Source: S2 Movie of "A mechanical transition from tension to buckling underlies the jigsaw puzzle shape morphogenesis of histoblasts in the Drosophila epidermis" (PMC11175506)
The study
The authors examine the shape and mechanics of histoblasts, the precursors of the adult epidermis, in Drosophila larvae, using live imaging, genetic perturbations, laser dissection, optical tweezers and computer simulations. Some measurements are repeated in embryonic tissue for comparison.

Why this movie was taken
It is the embryonic comparison for the optical tweezer experiments. It shows the germ band of an early Drosophila embryo at the onset of germ band extension. A near-infrared laser trap (1,070 nm), with no bead attached, is moved back and forth horizontally at one point on a cell junction; the arrow labelled "stimulus" marks this point. The trap follows a sinusoid with a period of the order of 2 s. Single greyscale panel, spinning disk microscope, 100x objective. The bright lines are cell junctions; the marker is not stated for this movie but is probably E-cadherin:GFP. The total frame is about 15 µm. Frame interval and total duration are not given, and no clock is printed.

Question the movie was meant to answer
When one point on a junction is oscillated, how do that junction and the junctions and vertices around it move?

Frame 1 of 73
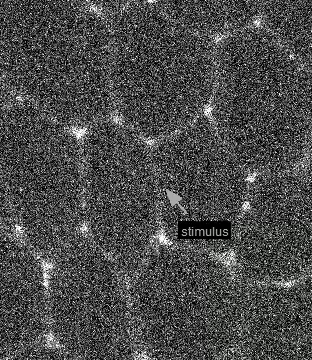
The germ band epithelium is a sheet of cells held together near the apex by adherens junctions, where E-cadherin clusters bind neighbouring cells and couple through catenins to cortical actomyosin. Myosin II keeps each junction under tension, and junctions meet at vertices where their pulls balance. In the germ band, myosin enriched on junctions between anterior and posterior neighbours is known to shrink them, driving the cell exchanges that extend the tissue.

The trap will probe this network passively. It grips the cell-cell interface without a bead, probably through a refractive index difference between the interface and the surrounding cytoplasm. Pushing sideways on a taut junction should bend it against its tension, and how far the motion reaches neighbours reports mechanical coupling and damping.

Here the target junction spans two vertices as a faint, nearly straight line, with no obvious kink at the stimulus point. Its neighbours also run fairly directly between vertices, as expected of junctions under tension, although the weak signal could hide small undulations. The marker, probably E-cadherin, is uneven: strong at many vertices and in a few short stretches, sparse along the target. One frame cannot show whether the trap is already pulling, so this serves as a reference shape.

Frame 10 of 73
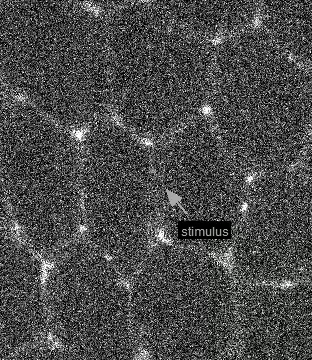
The germ band network keeps its arrangement over this interval. The same cells stay in contact, and no junction visibly shrinks or swaps neighbours. That fits a recording that is short compared with myosin-driven cell exchange, which is known to take minutes.

The target junction still runs nearly straight between its two vertices. Its middle may sway slightly toward the stimulus around frames 5 to 8 and return by frame 10, but by less than 0.1 µm, which this interval alone cannot separate from noise. The upper vertex ends slightly to one side of its starting position, and several vertices well away from the trap shift the same way by a similar amount. This is more likely common drift or tissue motion than force passed along the junctions.

Junction tension, together with drag from the cytoplasm and cortex, would keep a bend this small if the trap is already moving. The sparse marker near the stimulus hides the detail, so this stretch does not yet show how far a push would travel.

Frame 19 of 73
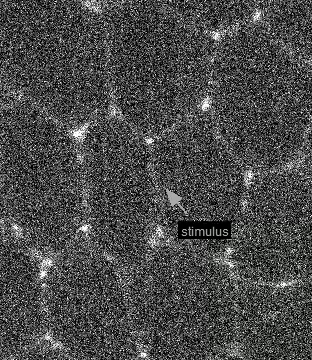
The germ band junctions begin to show a small rhythmic response to the trap, on top of a slow, uneven tissue deformation. The middle of the target junction leans away from the stimulus around frames 11 to 15 and swings toward it around frames 16 to 19, a change of about 0.1 µm. Together with the faint sway before it, this fits a cycle of roughly ten frames. The parallel neighbour sways the same way at nearly the same time, by a few hundredths of a micrometre. That suggests some force already passes through the shared vertices, the cytoplasm and the cortex of the cell between them, although both motions are close to the noise.

The slower motion is different in kind. Several vertices beyond the upper end of the target creep steadily away from it, by roughly a fifth to a third of a micrometre, while the target's upper vertex and the top vertex of the parallel junction hardly move. Rigid drift would carry all of them equally, so part of this is probably local tissue strain, perhaps from the embryo's own actomyosin activity, though slight tilt or focal change could contribute. All neighbour contacts persist.

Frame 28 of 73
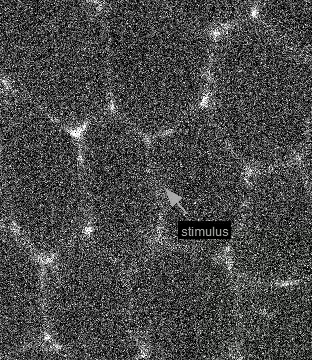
The target junction now completes a readable swing under the trap, and the junction beside it swings with it. The target's middle lies slightly to the far side of the line between its vertices around frames 21 to 24, then bows toward the stimulus by about 0.15 to 0.2 µm at frames 27 and 28. That is about ten frames after its previous lean toward the stimulus, so the same rhythm continues.

The parallel neighbour follows in step. Its lower vertex moves away from the target and then toward it by about 0.1 µm as the target bows, and its middle does the same by slightly less. The target's own lower vertex shifts the same way. Motion shared in timing and direction, and smaller than the target's, is what force passed from the trap would produce. A slower actomyosin imbalance probably adds to it, because the parallel junction's lower vertex also ends about 0.1 µm nearer the target than before.

Vertices beyond the target's upper end keep creeping away without reversing, which still looks like tissue strain. A short stretch beside the target's upper vertex stays marker-rich over several frames, perhaps an E-cadherin cluster, although focus could contribute. All neighbour contacts persist.

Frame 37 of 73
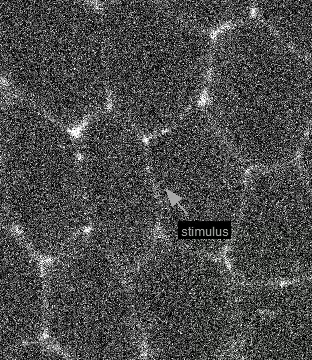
The target junction flexes through another cycle near the trap. Its middle is bowed toward the stimulus at the start, by about 0.15 to 0.2 µm, lies at or just past the line joining its vertices around frames 32 to 34, then bends toward the stimulus again by the end. The bend reverses while the two vertices move much less, as expected when a taut interface is pushed locally and its tension pulls it back. The faint, sparse marker still makes the size of any single bend uncertain.

The parallel neighbour sways back and forth in the same rhythm. It leans toward the target when the target bows toward the stimulus and leans back when the target flattens, over roughly 0.05 to 0.1 µm. Its lower vertex, which had moved toward the target, moves partly back. This neighbour has no trap on it, so the motion is probably transmitted across the cell between them, through the vertices, cortex or cytoplasm. The images do not separate those routes.

Most vertices, including the target's upper one, also share a drift of no more than about 0.15 µm. No neighbours exchange.

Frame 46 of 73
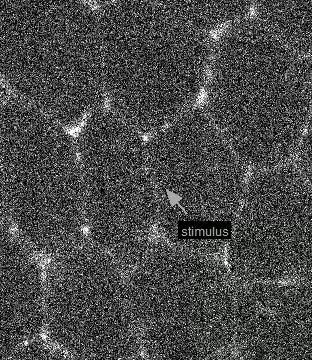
The target junction keeps flexing in the same rhythm near the trap. Its middle bows toward the stimulus by about 0.15 to 0.2 µm around frames 38 to 40, flattens onto the line between its vertices around frames 42 to 45, and is bowing again at frame 46. Successive bows come about ten frames apart, the regular timing expected if the trap drives them and not the cells' own contractions. A reversible bend with both ends nearly held is what a taut junction should do under a local sideways push, with line tension restoring it.

The parallel neighbour again moves in step, toward the target near frame 39 and back near frame 44, over roughly 0.1 µm. It shows no clear delay behind the target, so little viscous lag builds up over one cell width, within about one frame. The target's lower vertex swings with the bend more than the upper one does.

Under the rhythm, that diffuse lower vertex also shifts about 0.15 µm toward the parallel junction without returning, which probably reflects slow local strain. Most other vertices drift by about 0.1 µm. All neighbour contacts persist.

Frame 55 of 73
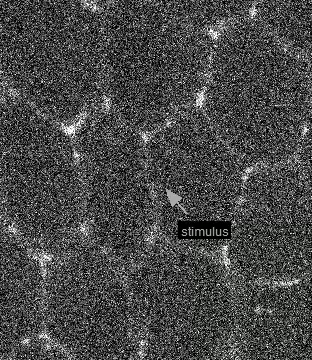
The target junction makes a larger bend and then recovers, so the curvature is driven and does not stand. Its middle bows toward the stimulus by about 0.3 µm around frames 47 to 49, relaxes within about two frames to a small residue of less than 0.1 µm around frames 51 to 53, and is bowing again by frame 55. While it is relaxed, its upper half lies slightly toward the parallel neighbour and its lower half toward the stimulus side, giving a slight S, although the faint marker makes that shape uncertain. A bulge from a pressure difference between the two cells would not come and go with the trap's rhythm, so it can account at most for the small residue.

The parallel neighbour sways in step, toward the target near frames 46 to 50 and away near frame 54, by several times less than the target. The junction one cell away on the other side does the same. Both flanking cells therefore probably pass on part of the motion.

The target's upper vertex shows no net shift. The lower one moves about 0.1 µm toward the parallel neighbour, whose own top vertex creeps about 0.15 µm away from the target, which slow tissue strain explains better than the trap. The marker-rich spot beside the target's upper vertex persists, favouring a stable E-cadherin cluster over focus. All neighbour contacts hold.

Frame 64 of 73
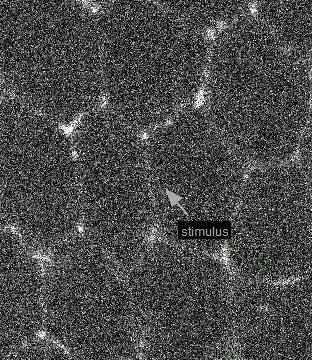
The target junction makes another full, reversible bend, the response expected when a taut actomyosin-backed interface is pushed sideways and released. It bows toward the stimulus by about 0.2 to 0.3 µm around frames 56 to 60, then flattens until it lies almost along the line between its vertices around frames 62 to 64. The bow comes ten frames after the previous one, so the rhythm holds.

The target's upper vertex moves little, so it probably acts as a near-fixed anchor. The diffuse lower vertex shifts toward the stimulus and back with the bend, by less than 0.1 µm, so some force reaches it.

The parallel neighbour has become gently curved toward the target, by about 0.25 µm at its middle. This curve is mostly slow, since it stays when the target flattens. A much smaller sway rides on it, toward the target near frames 57 to 59 and back by frame 64, in step with the target. Transmission is therefore present but weak. The ends of the parallel junction creep away from the target by about 0.1 µm, partly drift shared with other vertices. All neighbour contacts persist.

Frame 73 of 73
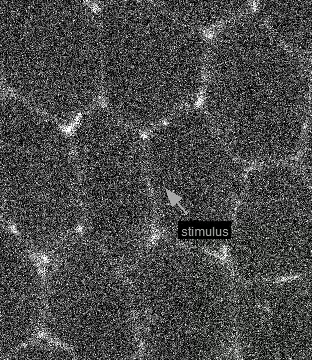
The target junction goes through another reversible bend, so it still behaves as an elastic, taut interface under the trap. It starts near the line between its vertices, bows toward the stimulus by roughly 0.2 to 0.3 µm around frames 66 to 70, then flattens and ends nearly straight. The repeated return to straight every ten frames favours a trap-driven deflection restored by junction tension over standing pressure curvature.

The lower vertex makes a short move toward the stimulus at frames 67 to 69 as the target bows, and the junction one cell away on the stimulus side moves the same way at the same time, by about 0.05 µm. The parallel neighbour keeps its gentle curve toward the target, and its in-step sway is now barely detectable, weaker than in earlier cycles. The target's upper vertex and its adjacent marker-rich spot hold position. Force therefore reaches the next junctions but falls off steeply, probably through anchoring of the vertices by other junctions and drag from cytoplasm and cortex.

All neighbour contacts persist to the end, so the bending occurred without cell exchange.

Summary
The germ band epithelium is a network of E-cadherin junctions (the marker is probably E-cadherin:GFP). Actomyosin tension tends to keep them straight, and their pulls balance at vertices. A sideways push should bend a junction, with tension restoring it and cytoplasm and cortex adding drag.

The target junction oscillates with a period of about ten frames. If that is the trap's cycle of about 2 s, a frame is about 0.2 s and the movie about 15 s. The rhythm is weak but present in frames 1–19, with swings of about 0.1 µm. Bows toward the stimulus of about 0.15–0.3 µm then peak near frames 28, 39, 48, 58 and 68, with a return close to straight between them. This cycle is short against the roughly 50 s dissipation time reported for Drosophila junctions (cited in PMC7033729), so a mostly elastic response is expected.

The tissue also strains slowly. Between frames 1 and 73 the target's upper vertex drifts by roughly 0.3–0.4 µm, while the next vertex toward the parallel junction moves about 1 µm. No neighbours exchange.

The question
The target junction bends most, at the stimulus, by up to about 0.3 µm, and recovers every cycle. Its neighbours move with it, in the same direction and with no delay larger than about one frame, but less. Over the whole movie the parallel junction and the junction one cell away on the other side sway at about a third to two fifths of the target's average amplitude, roughly 0.05 µm from extreme to extreme. The target's two vertices move by about a third to a half as much as the target, the lower one slightly more. Vertices about two cells away, beyond the parallel junction, move at about a fifth. No motion at this rhythm is found at the farthest vertices beyond the target's upper end, so whole-field shaking does not explain it. Deformation is therefore local and damped with distance, but it does cross one cell on each side. Single frames are too noisy to show the neighbours' sway, and it becomes clear only over several cycles. Whether it travels through junctions, cortex or cytoplasm is not shown.

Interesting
1. The junction joining the target's upper vertex to the next vertex toward the parallel junction lengthens by about a third and dims by about a third between frames 1 and 73. Stretching a fixed amount of E-cadherin would give about that dimming, so little may be added meanwhile. Other junctions brighten over the same time, so bleaching alone does not explain it, though focus could contribute. Confidence is moderate. Z-stacks with a membrane marker and untrapped controls would test this.

2. Marker at the parallel junction's top vertex spreads from a compact spot (frame 1) into an arm along one adjoining junction (frames 19–73), and signal on that junction about doubles. E-cadherin at germ band vertices is known to gather and disperse with cell area and Myosin II (PMC6037471), so this could be such a cycle or flow where tension is uneven. Confidence is moderate. Co-imaging myosin, with photobleaching of the arm, would test it.

3. The target's swing roughly doubles between the first and last parts of the movie, while the parallel junction's does not grow and falls in the last two cycles. The target may have lost tension, or the trap may have gripped it better as the tissue drifted. In chick the trap often holds a vesicle that pushes the junction (PMC7033729), and a captured vesicle could also change the grip. Confidence in the growth is moderate and in any cause low. A recorded trap position, a membrane marker, and laser cuts before and after trapping would separate these.

